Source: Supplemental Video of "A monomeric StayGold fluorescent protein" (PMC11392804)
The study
The authors solve the crystal structure of StayGold, a green fluorescent protein that is naturally a dimer, design substitutions at its dimer interface, and compare the variants with the original and other fluorescent proteins in vitro and in cells.

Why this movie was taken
To compare tags under repeated 488 nm illumination (spinning disc confocal, full laser power). Top row: live fission yeast (S. pombe) with the myosin light chain Rlc1 fused to GFP, StayGold (D, original dimer) or StayGold (M, E138D variant designed as a monomer); Rlc1 marks the cytokinetic actomyosin ring. Bottom row: human RPE-1 cells with mNeonGreen (mNG), StayGold (D) or StayGold (M); the text does not cite the movie for this row, but it matches the paper's experiment on fixed cells expressing tropomyosin (TPM2.2, actin-binding) fusions. Grey is tag fluorescence. Each row has its own clock (h:min:s): top 0 to 1:59, about 0.5 s per frame; bottom 0 to 29:52, about 7.5 s per frame. No scale bar; display contrast may differ between panels.

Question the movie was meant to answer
How does the fluorescence of each tagged protein change over time under this illumination?

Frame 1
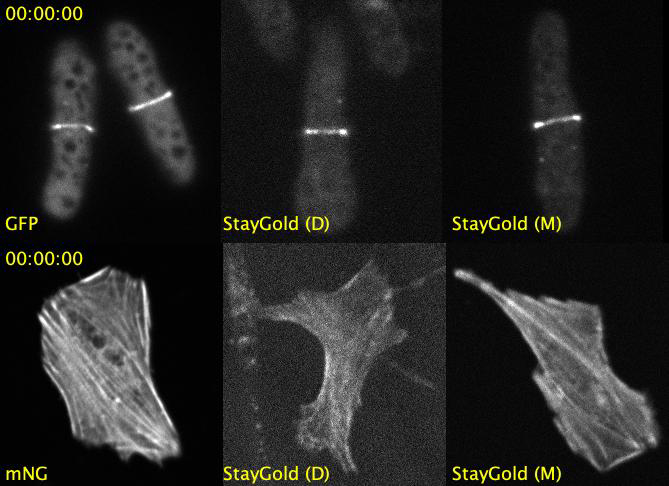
Two actin-based structures carry the tags here. In dividing fission yeast, myosin II, with its light chain Rlc1, pulls on actin in a ring beneath the membrane at mid-cell, and the ring constricts as the septum grows. Each ring, seen side-on, is a bright band still spanning nearly the full cell width, so little constriction has occurred. The StayGold rings are brightest at the cell edges, where the optical section cuts the ring. A diffuse Rlc1 pool fills the cytoplasm, most obviously with GFP, where dark round areas are probably vacuoles.

In the RPE-1 cells, tropomyosin, a coiled-coil dimer lying along actin filaments, marks long stress fibres with mNG and StayGold (M). With StayGold (D) the whole cell is weaker against a noisy background, yet its fibres stand out from the signal between them about as strongly as with the other tags. Low expression or a different display range would explain that more simply than failed assembly on actin, although a dimeric tag on a dimeric protein could disturb either, and one cell cannot tell.

Repeated 488 nm excitation will now test how long each chromophore survives before photochemistry destroys it. In live yeast, constriction or exchange of Rlc1 with the cytoplasm could also alter ring signal, though constriction takes tens of minutes (about 40 min in PMC4932180). If the RPE-1 cells are fixed, as seems likely, fading there should mainly report bleaching. This frame is the starting point for both.

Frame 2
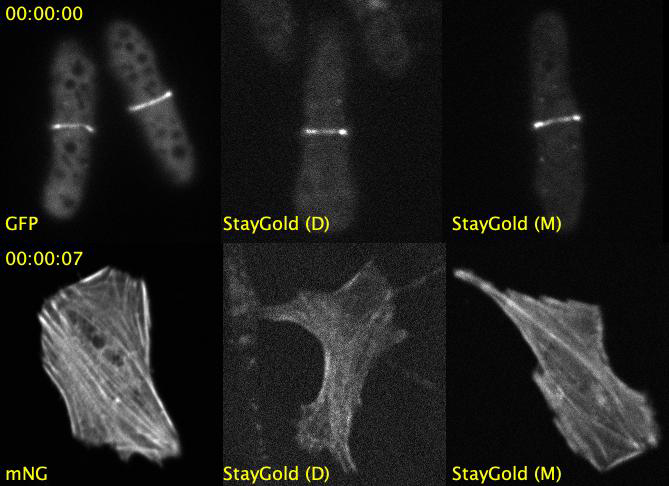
Every tag loses signal in this first step while the rings and stress fibres keep their structure. In about half a second the GFP, StayGold (D) and StayGold (M) rings all lose roughly 12 to 18% of their displayed signal, far too fast for myosin to constrict a ring, and each band still spans its cell. The faint cytoplasmic specks in the StayGold (M) cell stay where they were, so these small Rlc1 clusters are not visibly moving.

In the RPE-1 cells, 7 seconds takes about 10% from mNG and from StayGold (M), and about 15% from the StayGold (D) cell, whose neighbour, thin strands and surrounding background dim as well. A loss shared by tags of such different reputation probably includes something other than ordinary tag bleaching, such as autofluorescence, a reversible dark state or brighter illumination of the first image. One interval cannot separate these or rank the tags. The unmoved fibres fit fixed cells, though live stress fibres would also shift little in 7 seconds.

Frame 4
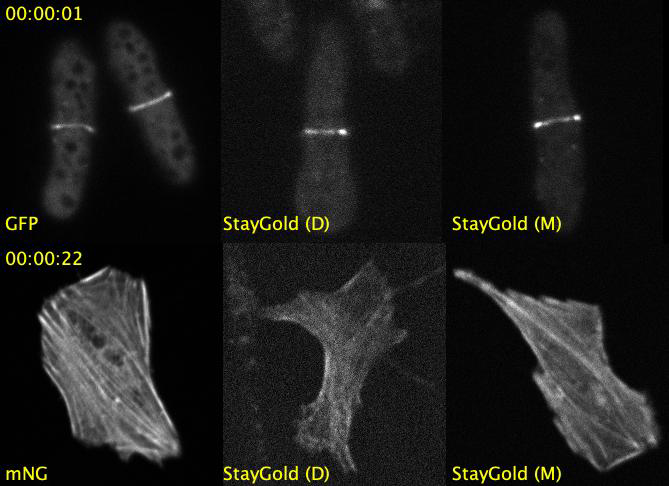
GFP is bleaching quickly in the live yeast. In both GFP cells the ring and the cytoplasm fade together within about a second, to roughly 60% of their starting signal, while the rings keep their width and shape. If myosin were leaving the ring, the cytoplasmic pool should gain signal rather than lose it, so the Rlc1 is probably still in place but carrying fewer emitting chromophores. Some GFP may have entered a reversible dark state, which steady illumination cannot distinguish from permanent destruction. Because light reaches the whole cell, exchange with the cytoplasm brings in little unbleached Rlc1.

The StayGold rings also lose signal, but more slowly, about 10% over this second against about 25 to 30% for GFP, and near-saturated display hides much of it. Their cytoplasm falls by a similar fraction, as expected if the tag bleaches in both pools.

In the RPE-1 cells, tropomyosin still marks the same unmoved fibres. mNG loses about 9% of its remaining signal in 15 s, while StayGold (M) loses only 1 to 2%, the first sign of a difference. The StayGold (D) cell dims by about 4%, but its weak signal over a falling background keeps its rank open.

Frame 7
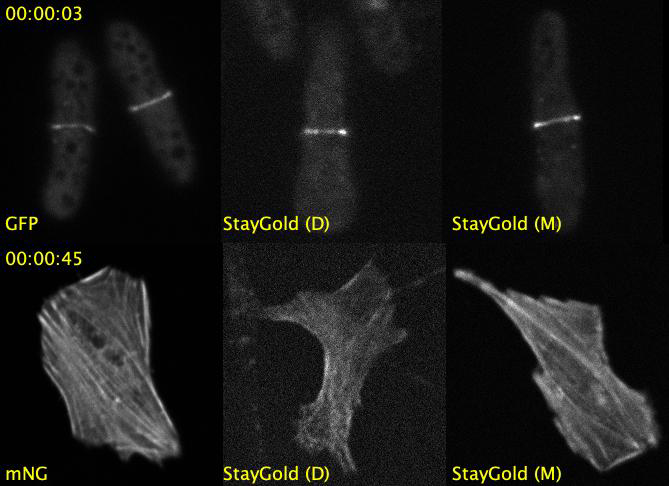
GFP keeps bleaching in the live yeast. Over about 1.5 s the rings and cytoplasm of both GFP cells dim again, step by step, to a little over 40% of their start, with ring width and vacuole outlines unchanged. This still fits chromophore loss across all Rlc1 pools better than myosin leaving the ring. Both StayGold rings fade too, to about 70%, though near-saturated display makes them look steadier than they are. The cytoplasm around each falls by much the same fraction as the ring, which again points to bleaching of one tag in two pools rather than release of Rlc1. Specks in the StayGold (M) cell hold their positions and only flicker in brightness, so they behave like small Rlc1 clusters held in place, near the noise.

In RPE-1 cells, mNG on tropomyosin is now dimming along stress fibres and between them, to about 70%, while StayGold (M) keeps about 85%, so the two begin to separate. The unmoved fibres argue against filament disassembly. The StayGold (D) cell declines modestly, and its neighbour and thin strands sink toward background, leaving that tag's own rate uncertain.

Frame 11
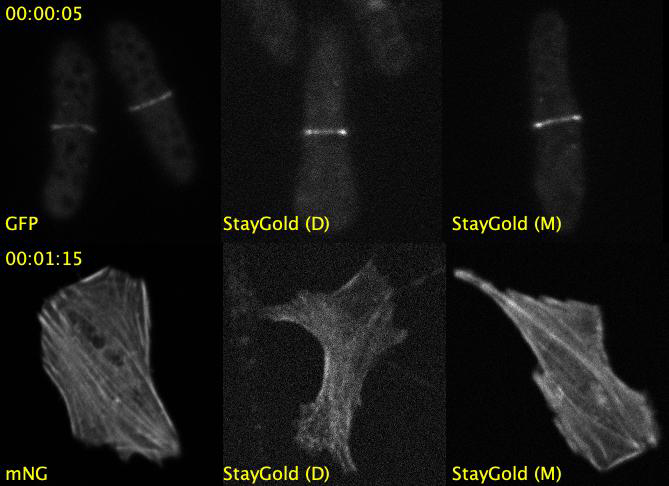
GFP continues to lose emitting chromophores on Rlc1. Over about 2 s, the rings and cytoplasm of both cells dim together to roughly 30% of their start. The rings still stand out with unchanged width, so myosin probably stays assembled while its label goes dark. Each excitation carries a small chance of damaging the chromophore, often through oxidation in other fluorescent proteins, so a gradual decline is expected. Both StayGold rings keep about 60%, having lost roughly a tenth of what they had 2 s ago against about a third for GFP. The specks around the StayGold (M) ring remain at the same sites, varying in brightness close to noise, so they give no evidence of clusters travelling.

In the RPE-1 cells, mNG has faded further over 30 s, along stress fibres and between them alike. The fibre pattern is preserved, which fits bleaching of tropomyosin's tag wherever it sits, rather than tropomyosin leaving actin. StayGold (M) fibres dim only slightly, widening the gap from mNG. The StayGold (D) cell drops a little more and keeps a larger share of its signal than mNG, though its falling background makes the size of that difference uncertain.

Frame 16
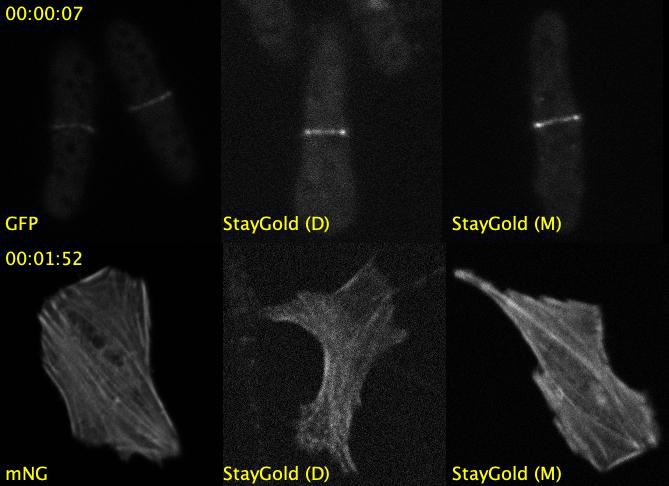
Most of the GFP on Rlc1 has now probably stopped emitting, after only about 7 s of illumination. Both GFP rings have become thin, faint bands with about a sixth of their starting signal, and the cytoplasm has fallen by the same proportion, with vacuole outlines still just visible. The two cells fade in parallel and without a sudden drop, as expected if each chromophore fails independently, whatever its cell or Rlc1 pool. The rings still span the cells, so the myosin is probably still there but nearly invisible. The StayGold (D) and (M) rings lose about a tenth over the same 2 s and keep 55 to 60% of their start, so monomerising the protein has not obviously cost it photostability in this setting.

In the RPE-1 cells, mNG on tropomyosin dims to about 40% along the unchanged stress fibres, while StayGold (M) fibres lose only a little and keep over three quarters. The StayGold (D) cell weakens slightly and also clearly outlasts mNG, but is too near background to rank against M. The rows cannot be compared directly, because exposure timing and cell preparation probably differ.

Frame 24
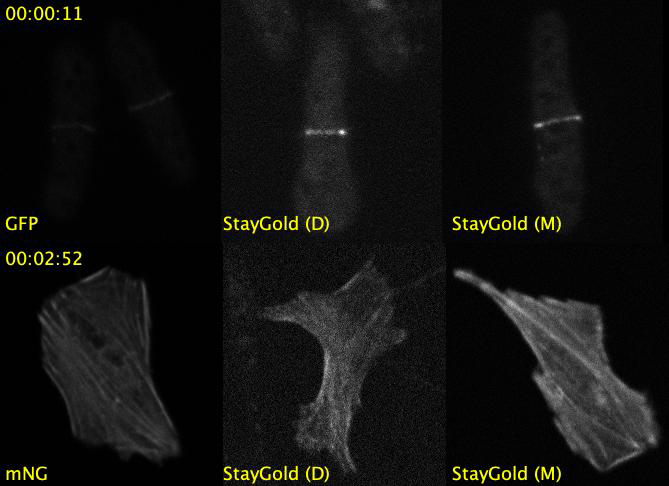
GFP on Rlc1 is close to exhausted, with both rings down to about a tenth of their starting signal and the cytoplasm almost dark after another 4 s. The fraction lost per second has fallen to roughly half of what it was in the first seconds, so the decline is not one simple exponential. Chromophores in different states, some residual autofluorescence or the display scaling could each produce such a tail. The bands still span the cells, giving no sign of constriction.

Both StayGold rings remain clear but dimmer, at about half their starting signal. In StayGold (D) one edge, brighter from the outset, holds its signal while the rest fades slowly, so it stands out more. The StayGold (M) ring keeps two edges of similar brightness and a fainter middle. Slow bleaching would lower the signal overall, and unequal Rlc1 clusters along the ring could leave one edge brighter, since Rlc1 is known to be clustered there.

In the RPE-1 cells, mNG on tropomyosin loses signal steadily over the minute, in fibres and between them, without the fibres moving. StayGold (M) drops only slightly. The StayGold (D) cell fades a little further, still too weak to rank against M.

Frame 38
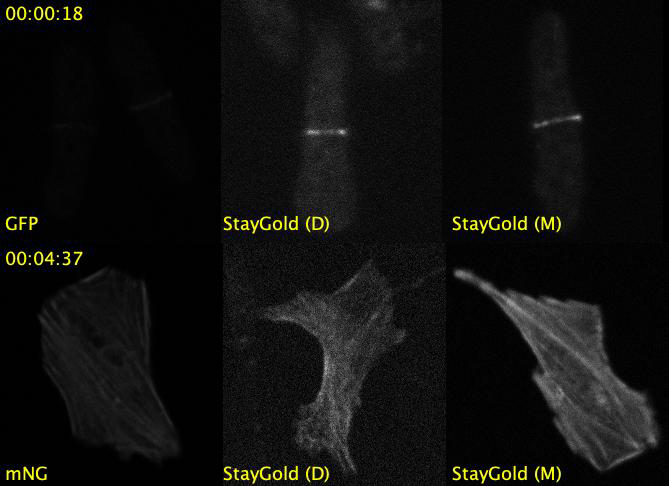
Bleaching has now taken nearly all the visible GFP from Rlc1. About 5% of the ring signal is left after another 7 s, with the cytoplasm almost black, so this label can hardly show any longer whether myosin stays in place. Both StayGold rings still span their cells at a little under half their starting signal and are fading slowly. In StayGold (M) the brighter edge has changed sides, one edge dimming while the other brightens slightly. Uniform light cannot brighten one side, so Rlc1 clusters shifting in the ring or through focus, or noise, probably add to the gradual bleaching. The specks near the StayGold (M) ring come and go and are not distinct at the end. They may have moved out of focus or bleached.

In the RPE-1 cells, mNG on tropomyosin drops markedly over 105 s, yet the faint stress fibres keep their positions, so the filaments probably remain intact. StayGold (M) fibres dim modestly. The StayGold (D) cell also changes little, so its lead over mNG has grown, while its high background still leaves D against M unranked.

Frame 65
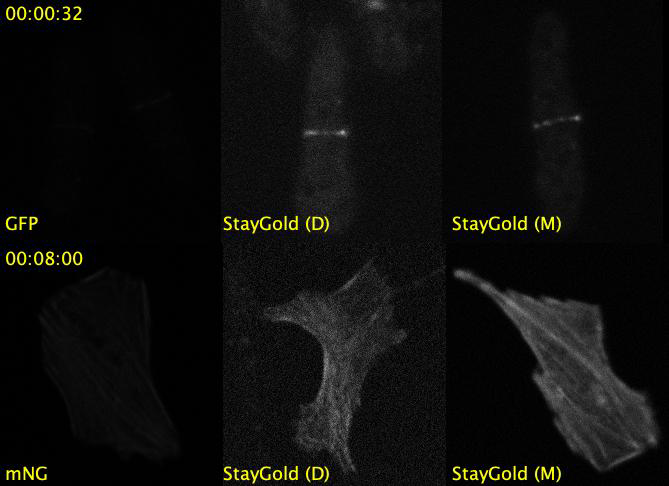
Both live StayGold rings go on fading, while GFP on Rlc1 is down to a barely detectable trace. Over 14 s the StayGold (M) ring dims from about 40% to about a quarter of its starting signal and breaks into a row of faint beads, and the StayGold (D) ring falls from just under half to just under 40%, thinning in the middle but keeping a bright edge. M loses somewhat more, though one cell each and unmatched display make that tentative. The beading probably reveals Rlc1 clusters as the signal falls, since both rings still span their cells without measurable constriction. One speck beside the StayGold (M) ring reappears at about 20 s, exactly where it was seen in the first seconds, stays for most of the next 11 s and then weakens. Its earlier disappearance was therefore probably a shift through focus, or renewal of Rlc1 at a fixed site, rather than bleaching alone.

In the RPE-1 cells, mNG on tropomyosin sinks steadily to a faint outline, under a tenth of its start, with fibres still in place. StayGold (M) fibres lose about a sixth of their remaining signal over more than three minutes. The StayGold (D) cell also declines modestly to about the same fraction, so both StayGold forms clearly outlast mNG, but cannot be ranked against each other here.

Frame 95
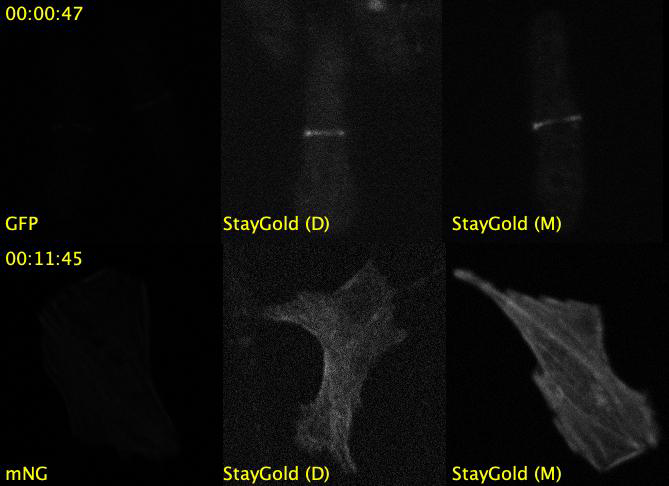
Both StayGold tags continue a slow bleach, while GFP on Rlc1 has almost nothing left to lose. Over 15 s the StayGold (D) and (M) rings dim modestly and their cytoplasm sinks further, yet both still span their cells, so constriction remains too slow to see. In each ring the brighter edge changes sides, and the beads in the StayGold (M) ring give way to a more continuous line. The earlier beading was therefore not a lasting break-up of the ring. In other fission yeast rings, Rlc1 clusters rotate by about 0.7 µm in 20 s (PMC4932180), so clusters moving within the ring could produce this, as could focus or noise. The speck beside the StayGold (M) ring keeps brightening and dimming at its one site, so it reports a small Rlc1 cluster held in place rather than one travelling.

In the RPE-1 cells, mNG on tropomyosin is now barely visible, while StayGold (M) still marks the same unmoved stress fibres with a gradual loss. In the StayGold (D) cell, fibres become harder to tell from the diffuse signal. Bleaching toward background or slight defocus is likelier than filament loss, since the cell outline holds.

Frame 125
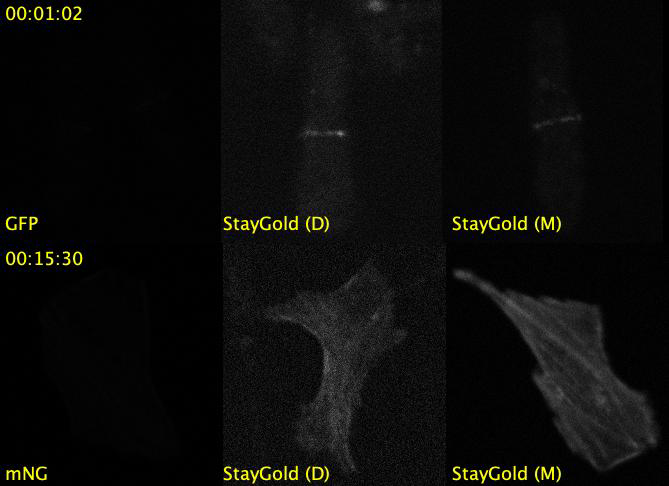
Both StayGold tags keep bleaching slowly on Rlc1, and GFP has essentially no signal left to report with. The StayGold (M) ring is beaded again after 15 s and has fallen from over a fifth to about 14% of its starting signal, after weakening, partly recovering and weakening again. The StayGold (D) ring first brightens, mostly at one edge between about 50 and 58 s, then drops, and the bright edge switches to the other side by the end. Irreversible bleaching cannot reverse, so these swings probably include noise, small focus changes or Rlc1 clusters moving through the optical section. The StayGold (D) ring loses less overall. Both rings still span their cells. Near the StayGold (M) ring, the long-lived speck creeps a short way toward the ring over about 10 s, and others flash up briefly elsewhere, so some of this Rlc1 is mobile.

In the RPE-1 cells, StayGold (M) on tropomyosin dims gradually over almost four minutes, in stress fibres and between them alike, while the fibres stay put. The StayGold (D) cell also declines, and its fibre texture sinks further into noise. mNG is now only a trace of the cell outline, so both StayGold forms still clearly outlast it.

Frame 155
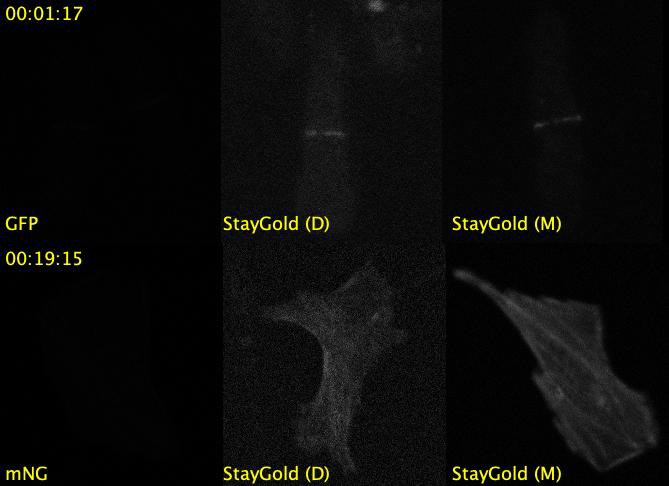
StayGold (D) keeps bleaching slowly on Rlc1, while the StayGold (M) ring holds nearly steady over these 15 s. The StayGold (M) ring ends about as bright as it began, now as short bright segments with a gap between them. The StayGold (D) ring loses roughly a quarter of its remaining signal. The edge that was bright at the start fades early, the opposite edge is brighter for several seconds, and after a short overall rise at about 73 s the ring ends more even. Clusters shifting within the ring or through focus, or noise, could explain these changes along the rings. The cytoplasm dims slightly around each ring, and both rings still span their cells, with no measurable constriction.

In the RPE-1 cells, StayGold (M) on tropomyosin fades gradually and evenly across the cell, with the same stress fibres in place, as expected for slow bleaching on intact filaments. The StayGold (D) cell also declines slightly, while mNG has almost reached background and can no longer report on tropomyosin.

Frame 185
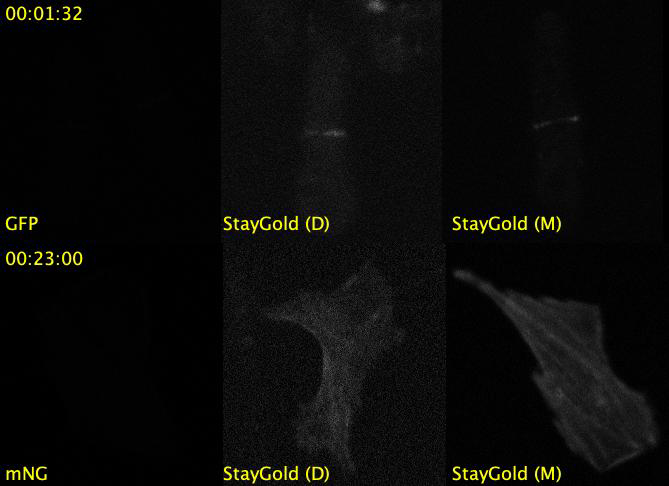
StayGold on Rlc1 is still bleaching slowly, and over these 15 s the rings change more in where their signal sits than in how much remains. In the StayGold (D) ring one edge is the brightest part until about 1:30. It then dims within a second or two while a segment in the opposite half brightens. The StayGold (M) ring carries two bright ends for most of the interval and finishes thinner, with a bright spot at one edge. Uniform illumination should not bleach one side selectively or brighten the other, so Rlc1 clusters shifting within the ring or through focus, or noise on a weak signal, are likelier causes. Both rings still span their cells, so any constriction remains too slow to see. GFP leaves at most a trace of each ring, too weak to report on it.

In the RPE-1 cells, StayGold (M) on tropomyosin dims slightly over almost four minutes, with the same stress fibres in place. The StayGold (D) cell also loses a little, its fibres mostly buried in noise, and mNG is practically at background. Both StayGold forms therefore keep outlasting mNG, with D and M still unranked.

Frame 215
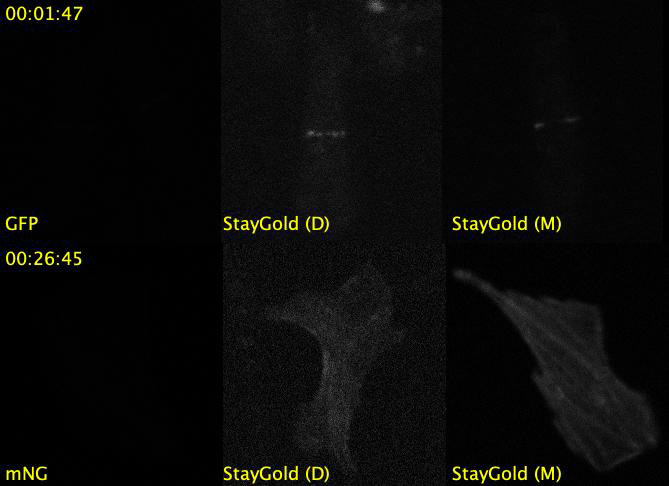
StayGold keeps bleaching slowly on Rlc1, and over these 15 s the signal again shifts within each ring more than it declines. The side of the StayGold (D) ring that had faded regains signal within a few seconds and is the brightest part for roughly 10 s, before the rest of the ring shows again as a row of beads reaching both edges. This recovery supports the view that the earlier one-sided loss was not permanent bleaching. Rlc1 clusters moving within the ring or through focus probably contribute, along with noise on so few emitting molecules. The StayGold (M) ring is dimmer and now split into two segments by a faint middle. Similar gaps have closed before and both ends stay close to the cell edges, so this is not evidence of a broken or constricting ring.

In the RPE-1 cells, StayGold (M) on tropomyosin dims slightly along unmoved stress fibres. The StayGold (D) cell loses about as little, near the noise, so the two remain unranked. GFP and mNG are too weak to report usefully on their proteins.

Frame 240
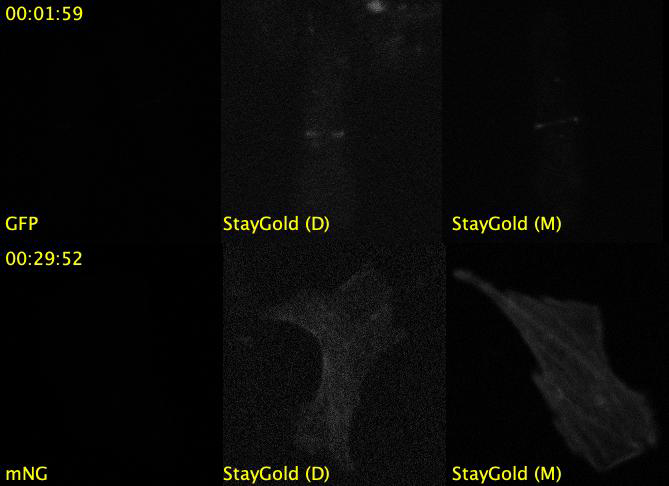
StayGold still reports both actin structures as the recordings end, while bleaching continues slowly. In the live yeast, the rings finish at roughly a tenth or less of their starting signal, and StayGold (D) has lost about a third of what it had 12 s ago. The StayGold (M) ring alternates between two bright ends and a thin line joining them, as in the last frame, so the gap looks like weak signal in the middle rather than a break. The StayGold (D) ring now has a faint middle between two segments. Cluster movement, focus or noise remain likely causes. Both rings look slightly narrower than at the start, by less than a tenth. Normal constriction (about 3.2 µm in 40 min in PMC4932180) would take off about a twentieth in two minutes, but fading edges could give the same impression, so constriction cannot be judged.

In the RPE-1 cells, StayGold (M) still marks the original stress fibres, slightly dimmer, and the StayGold (D) cell sinks a little further into noise. Each keeps about a quarter of its starting signal.

Overall, GFP on Rlc1 was nearly spent within about 18 s and mNG on tropomyosin within about 12 minutes, while both StayGold forms outlasted them. The monomer-designed variant therefore keeps much of StayGold's photostability, though these single, unmatched examples cannot rank M against D.

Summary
Myosin II, with light chain Rlc1, forms the actin-based ring that divides fission yeast, while tropomyosin lies along RPE-1 stress fibres. The movie mainly follows chromophores being destroyed on these structures. In live yeast, GFP faded in ring and cytoplasm together, halving in 2 to 3 s, with about 30% left at 5 s and 5% at 18 s. Because the cytoplasm did not brighten as the ring dimmed, bleaching explains this better than myosin release. The StayGold rings also faded from the first second, though more slowly: about 60% at 5 s, a little under half at 18 s and roughly 7 to 10%, patchy but detectable, at 1:59. No clear constriction occurred; an apparent narrowing of less than a tenth at the end is hard to separate from fading edges.

In RPE-1 cells, mNG halved in about 1.5 min, was barely visible by about 12 min and had practically reached background by 19:15. StayGold (M) halved in about 10 min and still marked the original stress fibres at 29:52 with about a quarter of its signal. The StayGold (D) cell fell to a similar fraction and kept its outline, but its weak fibres became indistinct. Fibres that stay put for 30 min fit fixed cells.

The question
The movie answers the question partly. Clearly, GFP on Rlc1 fades within seconds while both StayGold forms last through two minutes (compare 0:05, 0:18 and 1:59). mNG on tropomyosin is lost over minutes, whereas StayGold (M) persists to 29:52 (compare 1:15, 4:37 and 19:15). StayGold (D) also outlasts mNG, although its signal starts near background. The E138D variant therefore retains much of the original's photostability. All StayGold signals do decline, and all tags lose 10 to 18% in the very first step, which probably includes more than permanent tag bleaching. In the RPE-1 row the D and M declines nearly coincide; in the yeast row M falls somewhat further than D. The movie cannot turn this into a ranking, give true rates, or compare rows, because it shows one or two cells per tag, display scaling and saturation are unknown, and ring signals fluctuate.

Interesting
The StayGold (D) tropomyosin cell is weak from the start, yet its fibres stand out from the signal between them about as well as with StayGold (M), and both lose contrast late. Low expression or brightness is therefore likelier than failed assembly on actin; confidence is low with one cell. Matched expression, phalloidin co-staining and many cells would test this.

Late StayGold rings become patchy, the brighter edge swaps sides over 10 to 20 s, and gaps open and close (M is split at 1:47 but bridged at 1:59). This could reflect Rlc1 clusters moving within the ring, since such clusters are reported to rotate about 0.7 µm in 20 s in fission yeast (PMC4932180), or shifts through focus; confidence is low to moderate, since noise grows as signal falls. Fast volumetric imaging with a second ring marker, compared with fixed cells, would separate these.

Cytoplasmic signal relative to the ring looks higher with GFP than with either StayGold at time zero. The tag might change Rlc1 expression or incorporation, but ring stage, saturation and autofluorescence differ or are uncontrolled; confidence is low. Matched quantitative imaging, untagged controls, immunoblots and ring constriction timing would test it.

